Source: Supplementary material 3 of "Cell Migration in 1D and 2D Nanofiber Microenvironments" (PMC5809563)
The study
The authors seed human U251 glioblastoma cells on fibronectin-coated, suspended polystyrene nanofibres about 400 nm in diameter. They film and track cells on three geometries (a single fibre, two parallel fibres, or a net of crossed fibres) and compare the tracks with a computer model of migration.

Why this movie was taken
It is one of three example movies, apparently one per geometry. Which geometry this one shows is unsure: the file order suggests the fibre net, but the spindle outline of the cell in the first frame fits a single fibre better. The cells stably express GFP-actin (grey; brighter means more signal). Widefield fluorescence, 20x air objective, single panel; the fibres are not labelled in this channel. One image every 15 min for 5 h; the printed clock runs from 00 to 300, taken to be minutes. Scale bar 50 µm.

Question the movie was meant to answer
How do the position and shape of a cell on suspended nanofibres change over 5 h, if at all?

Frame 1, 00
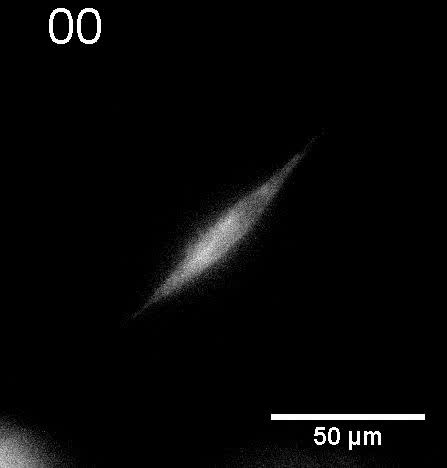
The glioblastoma cell is stretched along one axis and holds itself taut, most simply because it is gripping a single suspended fibre. The unlabelled fibre gives it adhesive fibronectin only along a line, with no floor to spread on. In such cells, integrins bind the fibronectin and couple it to actin. Polymerisation at the tips extends protrusions along the fibre, while myosin II pulls the ends toward each other and loads the adhesions. Migration needs this balance to break: one end must hold and advance while the other lets go. In mouse brain slices, cells of this same U251 line moved preferentially along blood vessels rather than following white-matter tracts, and many touched neither [PMC6818150], so the fibre isolates only one kind of guidance.

Here the cell visibly spans roughly 85 to 90 µm and is only about 12 µm across its middle, tapering into a fine process at each end. The background is cut to black, so the faintest tips are probably lost and the true length is greater. GFP-actin is strongest in the thick body, probably in large part because widefield light sums through its depth; it includes unpolymerised actin, and no separate stress fibres are resolved. Neither end has a broad lamella or a clear actin enrichment, so the cell shows no obvious front or rear, and one frame cannot reveal direction. Other, blurred cells lie at the edge of the field, probably out of focus.

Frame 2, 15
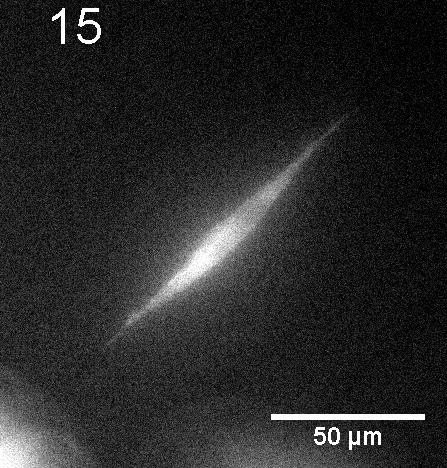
The cell keeps its taut, two-ended hold on the fibre, with no release and no clear migration. Its body is as wide as before, about 9 µm at half its peak signal, so there is no sign that it is thinning under extra tension. Both ends now trace farther along the same line, giving a visible span of about 108 to 115 µm. This cannot be counted as growth, because the first frame had its background cut to black, which hides dim tips; that display change alone could account for the whole gain.

The GFP-actin-dense part of the body lies about 2 to 5 µm nearer the blurred neighbours, and signal has fallen slightly on the other side of the middle. This small shift could be cytoplasm or actin redistributing between two loaded ends, or the cell turning slightly around its fibre. Neither end has clearly retracted, so the cell has no evident rear. The brighter background is not evidence of more actin.

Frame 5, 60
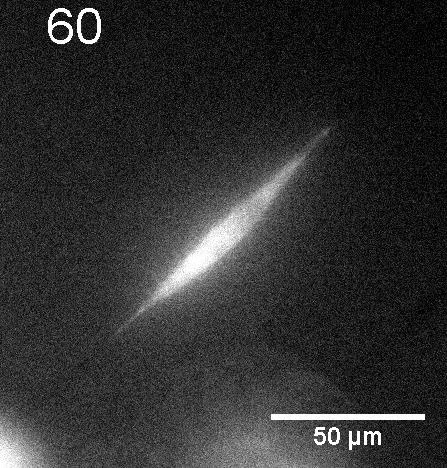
The cell has begun to draw back the end it had just been extending, so its balanced hold is weakening, though its body has not moved. Between 15 and 45 the tip farther from the blurred neighbours crept out about 8 µm while the other moved only about 2 µm, lengthening the cell from about 108 to 118 µm. By 60 the span had fallen to roughly 98 µm. Most of the loss is at the end that had advanced, where the tip withdrew about 13 µm, an average of at least 0.8 µm/min. That end is now thicker and brighter and ends sharply, so the process has probably shortened and filled with cytoplasm rather than faded from view. The opposite tip drew in about 6 µm, but it is faint, so that retraction is less certain.

A plausible cause is slipping or detachment of the tip adhesion under myosin-generated tension, letting actin contraction pull the process in; local protrusion collapse could look the same. The brightest part of the body shifted by less than 2 µm, so this is a length change, not yet migration, and does not establish a lasting rear.

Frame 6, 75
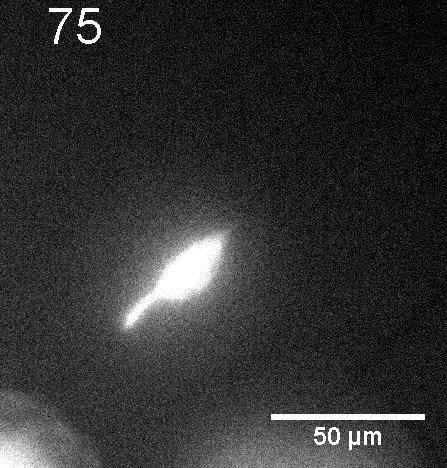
The cell has lost its hold at the end farther from the blurred neighbours and snapped back toward the end that still grips. The releasing tip withdrew about 47 µm in 15 min, an average of at least 3 µm/min, while the opposite tip moved inward by only about 4 µm. The span therefore halved, from about 97 to 46 µm. Its brightest region lies roughly 10 µm closer to the held end, so the retraction that began by 60 has now shifted the body.

Failure of the remaining adhesions on that side would let myosin contraction and stored elastic tension pull the cytoplasm in. In other glioma cells on suspended fibres, stick-slip migration likewise ends each cycle with a slingshot-like retraction of the trailing edge [PMC9982589]. The body is now about 15 µm wide and bulges to one side of its surviving process, consistent with slack cytoplasm hanging off the fibre. Compaction probably explains much of the brighter GFP-actin, though saturation exaggerates the width. The held end is a candidate front, but it has not advanced; early rounding before division or death remains possible.

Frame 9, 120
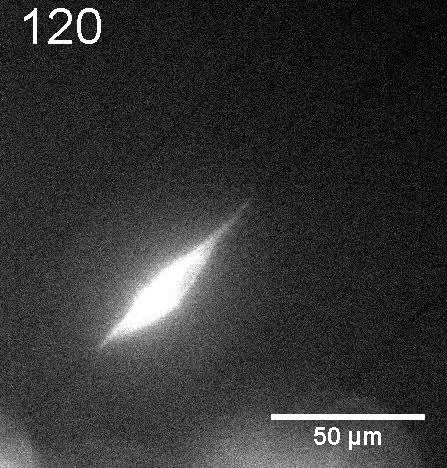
The cell has completed a step of migration and is now stretching out again. After the rear let go, the body moved about 12 µm toward the end that had kept its hold, nearly all by 90. That end also advanced about 10 µm, fast at first and then slowing, so the candidate front from the last note has now moved forward. This fits released tension and myosin contraction pulling the cytoplasm toward the surviving adhesions, while actin polymerisation pushes the tip onward.

From 90 the cell also has a thin process at the former rear. Part may be a tether drawn out as the body left, but its tip now lies some 13 µm beyond its position at 75, including a further gain after 105, so it has probably regrown along the same fibre. The span has recovered from 46 to about 69 µm and the bulge has flattened into a spindle, which suggests tension is returning between two grips and makes rounding for division or death less likely. With both ends extended, its next direction is open.

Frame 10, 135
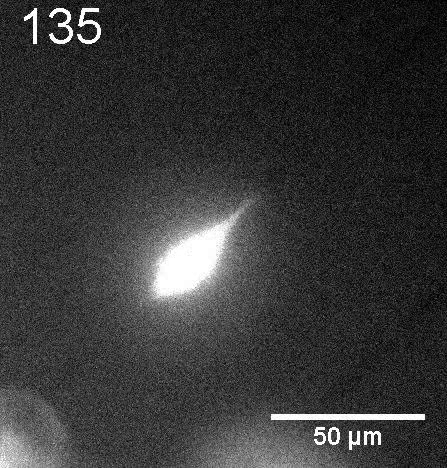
The cell has reversed: the end that led the last step has let go, and the body has been drawn back toward the process it regrew at its former rear. The former leading tip, nearer the blurred neighbours, withdrew about 23 µm in 15 min (at least 1.5 µm/min on average), while the opposite tip stayed within about 2 µm. The span fell from about 69 to 47 µm, and the body shifted roughly 13 µm, undoing most of the earlier step.

The regrown process was therefore probably a working grip, able to bear load when the other adhesions failed. Myosin contraction and stored tension would then pull cytoplasm toward it, consistent with the body thickening from about 14 to 17 µm, though saturation exaggerates this. The new leading tip has barely advanced. The candidate front was only temporary, so on this line polarity seems to depend on which end holds, a tug-of-war rather than persistent migration so far.

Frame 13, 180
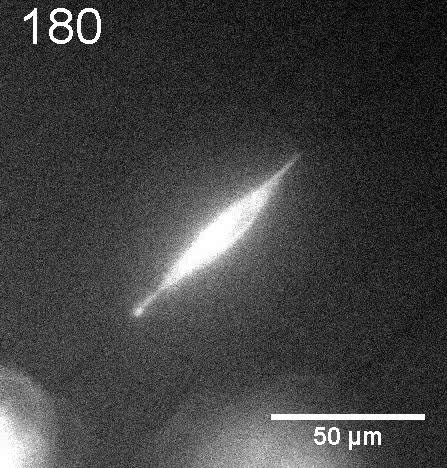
The cell has carried its reversal forward: the end that held at 135 now advances and pulls the body along, and a new process grows out at the opposite end. Most of this happened by 150, when the leading tip, farther from the blurred neighbours, advanced about 13 µm and the brightest part of the body followed by a similar distance. The tip then gained only 3 to 4 µm per 15 min while the body stayed put. This fits actin-driven extension from a working grip, with contraction drawing cytoplasm after it.

The trailing tip also moved outward, about 8 µm in all, so its process is not merely a tether. GFP-actin marks a swollen tip there at 165, shrinking to a small spot by 180. This may be a local protrusion settling into an adhesion, though pooled cytoplasm could look similar.

Now about 75 µm long and 11 µm wide, the cell is probably under tension again. Direction persisted beyond one release, but by earlier estimates the body is back near its starting position, so it has shuttled more than travelled.

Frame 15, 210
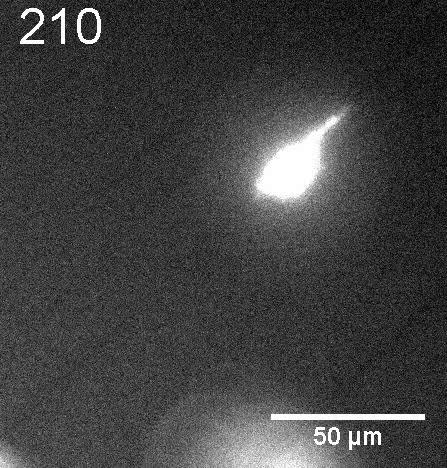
The cell has taken its largest step so far, releasing its rear and lurching the way it was already heading, away from the blurred neighbours. By 195 the leading tip had extended another 10 µm or so while the trailing tip drew in about 5 µm and lost its GFP-actin spot, so any adhesion there was probably short-lived. The rear then withdrew about 50 µm by 210, averaging at least 3 µm/min, and the span collapsed from about 80 to 43 µm. The body moved roughly 30 µm forward, while the neighbour below did not shift with it, which argues against stage drift.

As at 75, failing rear adhesions probably let stored tension and myosin contraction pull the cytoplasm into a compact, one-sided bulge. This time, however, the front gained another 13 µm or so, although brightening could reveal more of its faint tip. Protrusion and rear release now work in the same direction, giving the cell its first clear net displacement, more than 30 µm from where its body began. With the earlier reversal on the same line, one step does not show that this direction will persist.

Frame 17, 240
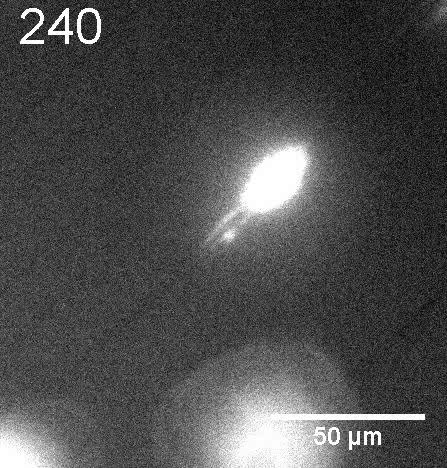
The cell has reversed again: it lost its leading hold and was pulled toward a newly grown grip on the side of the blurred neighbours. By 225 the front had edged forward about 5 µm with a GFP-actin-rich swelling, while about 15 µm of new process grew from the bare rear. By 240 the front had withdrawn about 24 µm (at least 1.6 µm/min), and the body recoiled about 10 µm as the new process advanced its tip by about 8 µm. The swelling therefore did not mark a durable adhesion. As at 135, contraction probably drew the cytoplasm toward the end that held.

The new process appears as two parallel strands about 3 µm apart, one with a GFP-actin spot near its end at 240. Faint dark lines in the background, probably the unlabelled fibres, all run parallel to the cell, so it sits in an aligned array rather than a net. One such line continues beyond the cell in register with one strand, and none is detected under the other. The second strand is therefore more likely the edge of one process or a defocus effect than a second fibre, although a fainter fibre could escape detection. The body ends only about 5 µm behind its 210 position, so most of that step survives.

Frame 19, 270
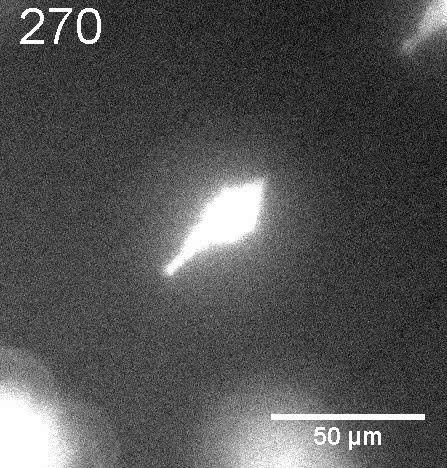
The cell has re-extended and then lost its grip at the end farther from the blurred neighbours, so its body is pulled further back toward them. By 255 that end had regrown about 16 µm with a GFP-actin-rich swollen tip, and the opposite process gained about 5 µm while the body stayed put and slimmed. By 270 the swollen end had withdrawn about 34 µm (at least 2.3 µm/min), the span fell from about 68 to 44 µm, and the body recoiled about 19 µm into a one-sided bulge. The holding tip advanced another 10 µm, so protrusion and rear release again worked together.

As before, a swollen tip did not mean a lasting adhesion. Most of the 210 step is now undone. The process looks single, which weakens the two-fibre reading.

Another cell advances from the opposite side, nearly in line with this one. Their visible tips remain tens of micrometres apart, so contact-induced retraction is unsupported.

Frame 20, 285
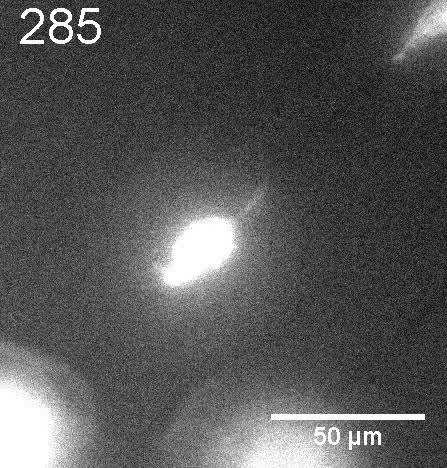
The cell has pulled its body up to the end that still grips, without extending that end much further, leaving only a thin tether behind. The body moved about 13 µm toward the blurred neighbours while the leading tip gained no more than 2 to 3 µm, so contraction probably dominated over protrusion. The long process has been absorbed into a compact body about 30 µm long and 18 to 19 µm wide, the shortest so far, though saturation exaggerates its width.

The faint strand behind ends within about 3 µm of the 270 rear. It is therefore most likely a retraction fibre, still attached as the cytoplasm withdrew, rather than new growth; it may offer a track for later re-extension. By earlier estimates the 210 step is now fully undone, with the body roughly 10 µm beyond its pre-step position. Early rounding remains possible but unproven. The opposing cell advanced about 5 µm, still nearly 60 µm from the strand.

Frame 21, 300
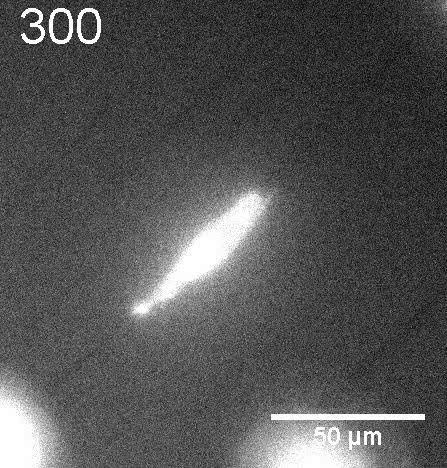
The cell has re-extended from both ends while its body stays in place, so the compaction at 285 was a pause between stretches and early division or death is now unlikely. The tip toward the blurred neighbours advanced about 13 µm, probably by actin polymerisation, and carries a GFP-actin spot, though earlier tip enrichments did not mark lasting grips. Cytoplasm also spread about 13 µm the other way, stopping near the old end of the faint strand. This supports the strand as a still-attached retraction fibre that guided refilling. With the body narrowed from about 18 to 14 µm and the cell about 58 to 60 µm long, tension is probably returning.

The opposing cell's tip withdrew roughly 20 µm or more, out to the edge of the field, without visible contact, though defocus may contribute.

Over 5 h the cell kept to one line within an array of parallel fibres, favouring a single fibre. It cycled between spindle and compact shapes, shuttling as its grips alternated. Its body was drawn over some 60 µm of fibre, yet ended within about 10 µm of where it began.

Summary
A suspended fibre probably offers the glioblastoma cell adhesion only along a line. Actin polymerisation is thought to extend its ends and myosin to pull them together, so the body moves when one grip fails. The cell began as a taut spindle, and the end away from the blurred neighbours crept outward until it was about 118 µm long (45). That end released between 45 and 75, and the body moved about 20 µm toward the holding end by 120, mostly by 90. After re-stretching, the opposite end released by 135, reversing the move. The cell advanced away from the neighbours, re-stretched by 180, and made its largest step at 210, about 30 µm. The leading end then released by 240 and again by 270, drawing the body back. By 285 the cell was compact, with a thin strand behind it, and by 300 it was a spindle again. This resembles the stick-slip migration described for other glioma cells on suspended fibres [PMC9982589], although adhesions, myosin and force were not imaged here.

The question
The movie answers this clearly for one cell. Both position and shape change, repeatedly and reversibly, along one line. Shape cycles between a long spindle (45, 180) and a compact body, often one-sided (75, 210), with a partial return to a spindle at 300. The body ranges over about 60 µm (compare 120 with 225), yet at 300 it lies only about 1 to 10 µm from its start, depending on whether its brightest part, all its GFP-actin or the midpoint between the ends is used. Geometry is answered only partly. A net is very unlikely: faint dark lines, probably fibres, all run parallel to the cell, whereas the cell in supplementary movie 1 sends arms out in several directions, as expected on crossed fibres. A single fibre fits best, because one line continues beyond the cell; a second fibre very close by cannot be excluded, given the paired strands at 225 and 240. The first frame has its background cut to black, so its visible length is an underestimate and growth from 00 to 15 is not established.

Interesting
First, loss of one grip often accompanied advance of the other end (75 to 90, 210, 240, 270; delayed after 135). Released tension or membrane might favour protrusion. Confidence is moderate for the pairing, low for causation, since 15 min intervals hide the order. Laser-severing one process under fast imaging with a membrane-tension probe would test it.

Second, swollen, GFP-actin-rich tips preceded withdrawal (165 to 210, 225 to 240, 255 to 270). They may mark contracting or weakly attached protrusions; pooled cytoplasm, or the coiling of tips around fibres reported for other glioma cells [PMC9982589], are alternatives. Confidence is low: in supplementary movie 2 the leading tip is swollen at 225 and the cell still moves on. Paxillin imaging, with a volume marker to normalise actin, would separate these. The spots at 180 and 300 lie within a few micrometres of each other, so a local fibre feature is possible; imaging the fibres directly would show it.

Third, major releases at 75, 135, 210, 240 and 270 switched ends irregularly, suggesting unstable polarity. This is not a fixed habit of spindle-shaped cells on fibres, since the cell in supplementary movie 2 travelled more than 130 µm one way before turning back. Its fork-ended tips may mean parallel fibres, but that is a guess from one cell of each kind. Tracking many cells on each geometry with graded myosin inhibition and polarity reporters would test this.

